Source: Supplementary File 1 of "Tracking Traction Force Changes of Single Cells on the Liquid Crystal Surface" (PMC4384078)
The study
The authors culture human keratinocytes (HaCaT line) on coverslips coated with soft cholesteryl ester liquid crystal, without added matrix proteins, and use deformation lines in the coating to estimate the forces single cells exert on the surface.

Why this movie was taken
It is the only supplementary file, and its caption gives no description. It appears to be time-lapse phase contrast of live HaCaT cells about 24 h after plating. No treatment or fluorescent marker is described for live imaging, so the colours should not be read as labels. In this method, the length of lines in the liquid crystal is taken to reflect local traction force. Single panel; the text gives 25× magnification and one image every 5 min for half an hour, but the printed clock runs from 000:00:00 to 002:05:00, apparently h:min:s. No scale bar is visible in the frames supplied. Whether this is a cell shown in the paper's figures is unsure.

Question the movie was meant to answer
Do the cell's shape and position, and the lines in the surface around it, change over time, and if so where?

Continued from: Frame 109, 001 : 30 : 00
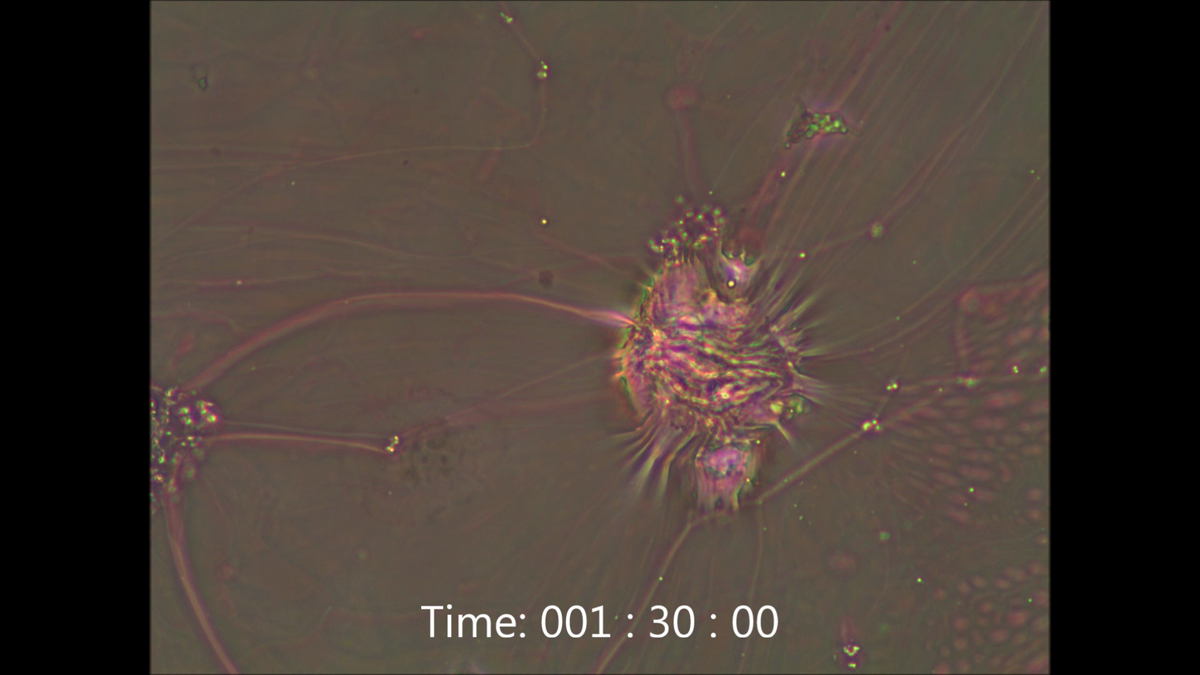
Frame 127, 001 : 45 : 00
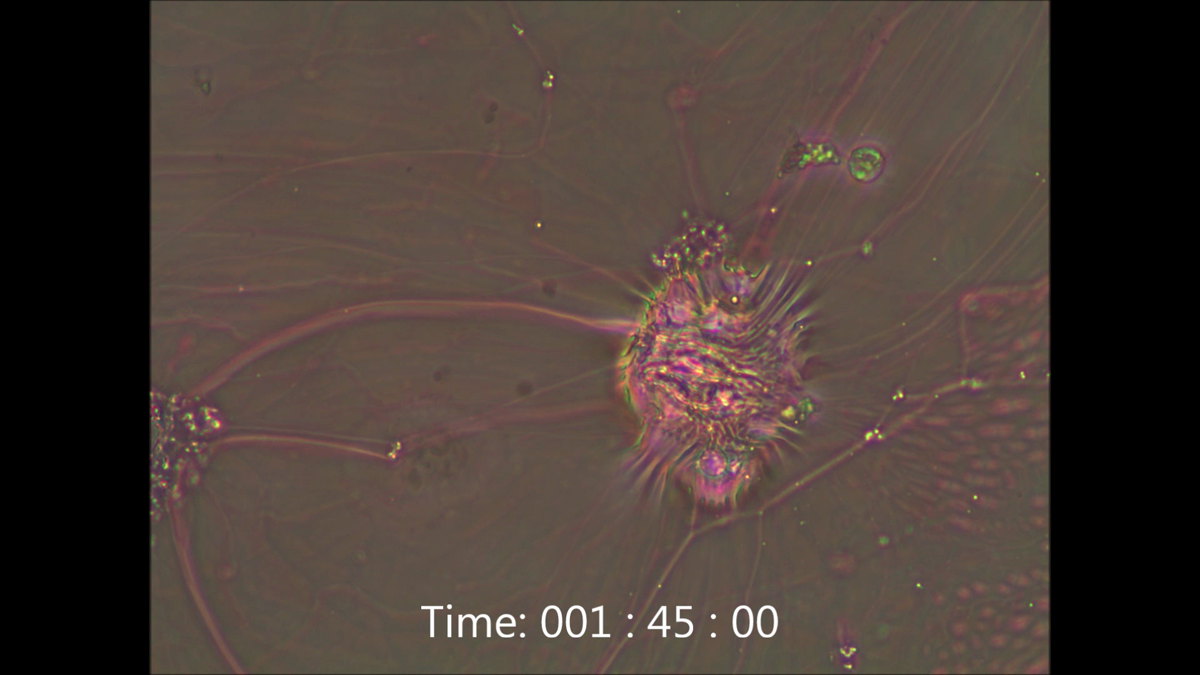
The keratinocyte group spreads its grip along the upper-right flank and hauls that film in steadily. The upper-right cluster and nearby particles move inward at every step, well beyond the slight downward drift. A sheaf of long, curved folds builds there from 1:35, while the middle of the right flank loses its long spikes. Load has probably passed from older adhesions to newer ones around the edge. The sheaf bends into the central folds, so this traction still appears linked to central compression.

These folds also fill the cleft beside the small upper-right lobe, again weakening its reading as a cell boundary. The lower lobe draws slightly toward the main body as the strand junction slips a little away, suggesting partial release at its tip. Folds still fan around its flanks, so it remains attached. Its rounded body sharpens into a ringed disc, consistent with a nucleus, though focus may contribute.

A round granular cell appears by 1:40 and quickly shifts beside the upper-right cluster without visible folds, so it is probably loose.

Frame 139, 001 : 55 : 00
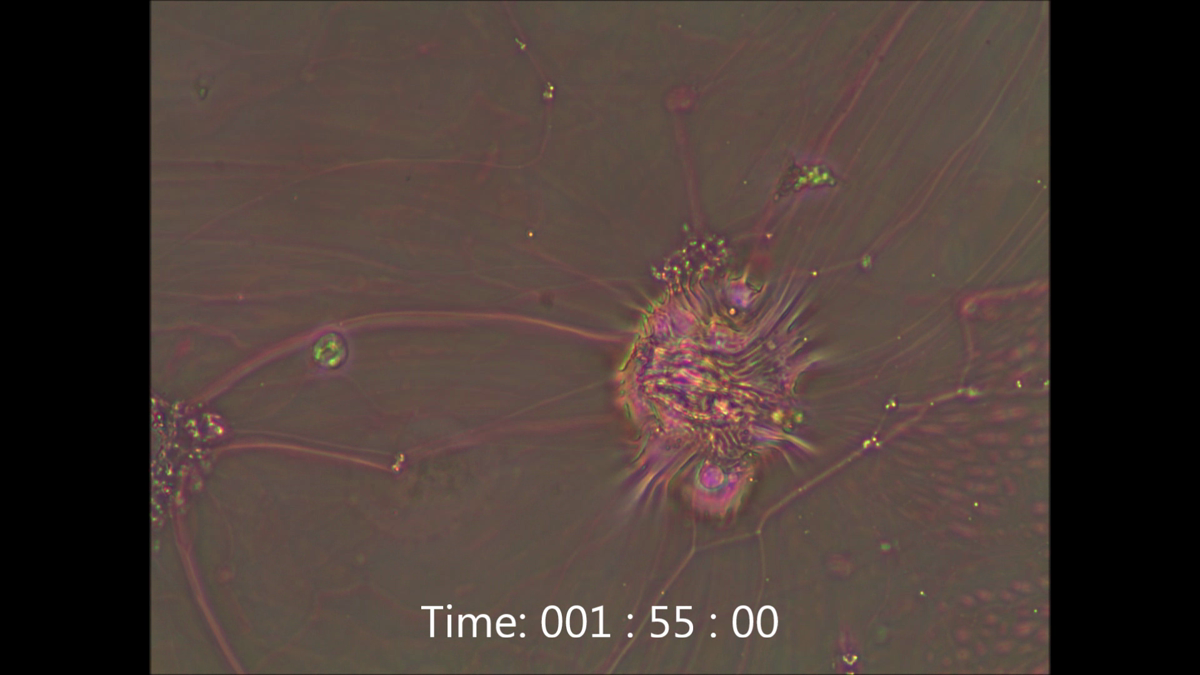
The keratinocyte group concentrates its right-hand traction into fewer anchor points while the lower lobe loses hold at its tip. By 1:50 a concave edge opens midway along the right flank, and it persists at 1:55 between the upper-right sheaf and a bundle of lower-right folds that lengthens. Probably the adhesions between them slipped, leaving a contractile actin arc strung between stronger sites. The upper-right cluster still travels toward the cells, well beyond the downward drift, so pull there is sustained.

Below, the lobe's fringe shortens and its margin becomes smooth and rounded by 1:55. The strand junction moves away slightly faster than the drift, fitting film recoil after the partial release suggested at 1:45. Its nucleus-like disc is now clearer, perhaps because fewer folds lie beneath it. Folds on the lower-left flank persist, so the group as a whole remains anchored.

A round granular cell lies beside the small upper lobe at 1:50, and a similar one appears far to the left by 1:55. If it is the same cell, so large a jump confirms it is floating rather than crawling.

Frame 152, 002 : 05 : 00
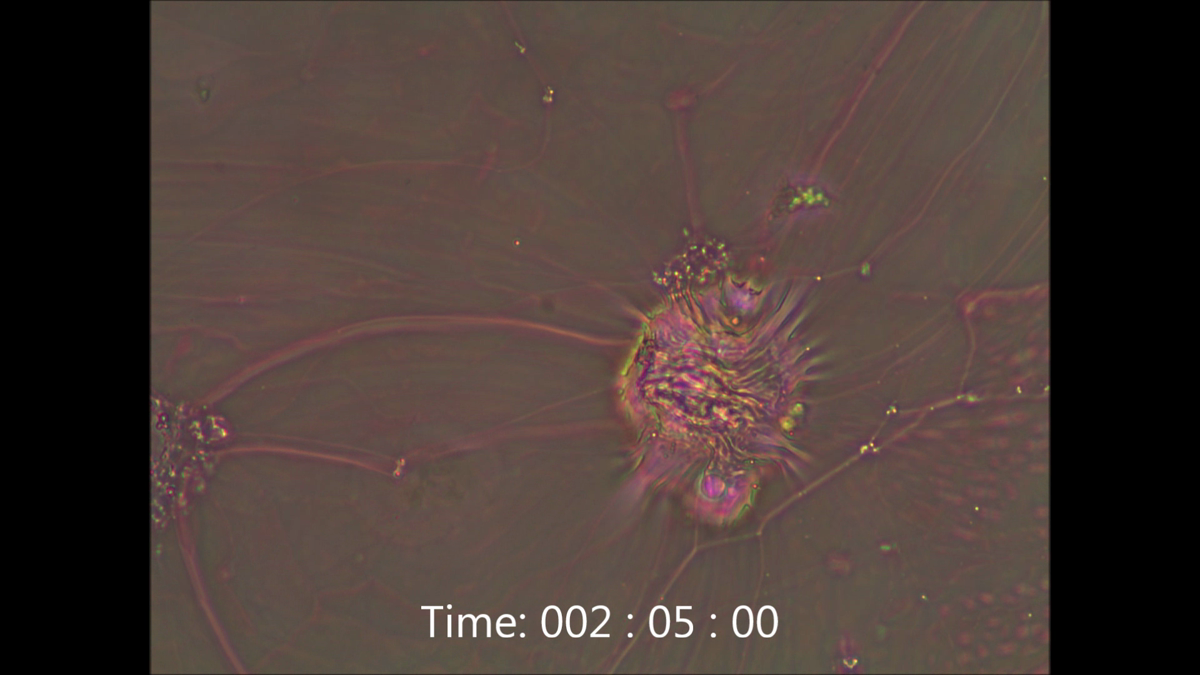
The keratinocyte group keeps hauling film in from the upper right while redistributing load around the rest of its edge. The upper-right cluster and the particle below it travel inward well beyond the slight downward drift, faster before 2:00 than after. The concave right edge fills out and carries a fan of shorter folds, so that gap was short-lived; probably new adhesions formed between the stronger anchors and shared their load.

On the lower left, long coarse folds persist at 2:00, then fade by 2:05 as the upper-left spikes shorten and the left border crumples, suggesting that grip slips there, although focus also shifts. The lower lobe and its nucleus-like disc move slightly outward while the strand junction holds against the drift, consistent with the lobe re-spreading and regaining some hold.

The round granular cell is gone by 2:00, supporting its reading as loose. Over the two hours since 0:05 the group has kept its place in the surrounding film, with traction moving around its perimeter and compression persisting centrally. Blurred discs that are probably on the glass have hardly moved, so much of the shared downward drift is probably film gliding with the cells on it.

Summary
Keratinocytes pull inward on the soft film, presumably through integrin adhesions loaded by actin and myosin II. The film records that pull as spikes at the edge, folds beneath the cells and displaced particles. From 0:05 to 2:05 the group stays attached and the film around it is drawn in almost without pause: landmarks on opposite sides of the field end 6–11% closer together. The folds change more than the pull does. A left lobe, bulging at 0:05, is drawn in and flattens by 0:40. Edge folds strengthen by 0:30, look shorter at 0:40, partly through focus, and grow on the right by 0:50. Film at the upper right is hauled in throughout. Hold below slips by 1:05, is steady to 1:15, improves by 1:30 and weakens at the tip around 1:55. Local loading, slipping and re-forming of adhesions probably explain this, while central compression persists.

Two pictures are out of order. The one labelled 0:35 is the 1:05 picture shown again, and the 0:00 picture fits between 0:55 and 1:00 in both folds and landmarks. The apparent release at 0:05, burst of traction at 0:35 and recoil at 0:40 are therefore not real events, and the true 0:35 state is missing.

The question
The movie answers clearly that shape and lines change, and partly where traction changes. With 0:05 as baseline, the left lobe is drawn in, and by 1:30 folds have regrouped on the right and lower left. By 2:05 long folds sweep along the upper-right flank, the lower-left ones have faded, and the lower lobe is rounded. The group hardly moves through the surrounding film, but film and cells together shift by about a quarter of the group's length past blurred discs that stay put. Those discs are probably on the glass, so the film is probably gliding, and only part of the small step-to-step jitter is stage movement. The clearest local displacement is at the upper right: beyond that shared shift, a bare particle approaches the group by about two-thirds of its length. Force size is not answered: there is no calibration, scale or cell-free reference, and focus alters line visibility.

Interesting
First, the upper-right particle approaches at every step from 0:05 to 2:05 while edge folds come and go. This would fit a film that flows under steady traction, so fold length and accumulated displacement may report different things. The movement is certain and, since the particle is bare, it is unlikely to be a crawling cell; flow is a guess. On another viscous substrate, MDCK epithelial cells deform the surface, and inhibiting myosin II or Rho-kinase blocks this (PMC4571640). Embedded beads and blebbistatin with washout would show here how much recoils and how much is permanent.

Second, several smooth round bodies, clearest at 0:25–0:30, suggest several cells or one multinucleate cell. I am moderately confident they are nuclei. Hoechst with a membrane or E-cadherin label would decide whether "single-cell" traction applies.

Third, long strands join the group's left border to a granular cluster at the field edge, and that cluster also moves toward the group. They could carry tension between distant cells, but may be pre-existing film texture; confidence is low. Cutting a strand by laser, or relaxing one group locally, while tracking beads at both ends would test it.

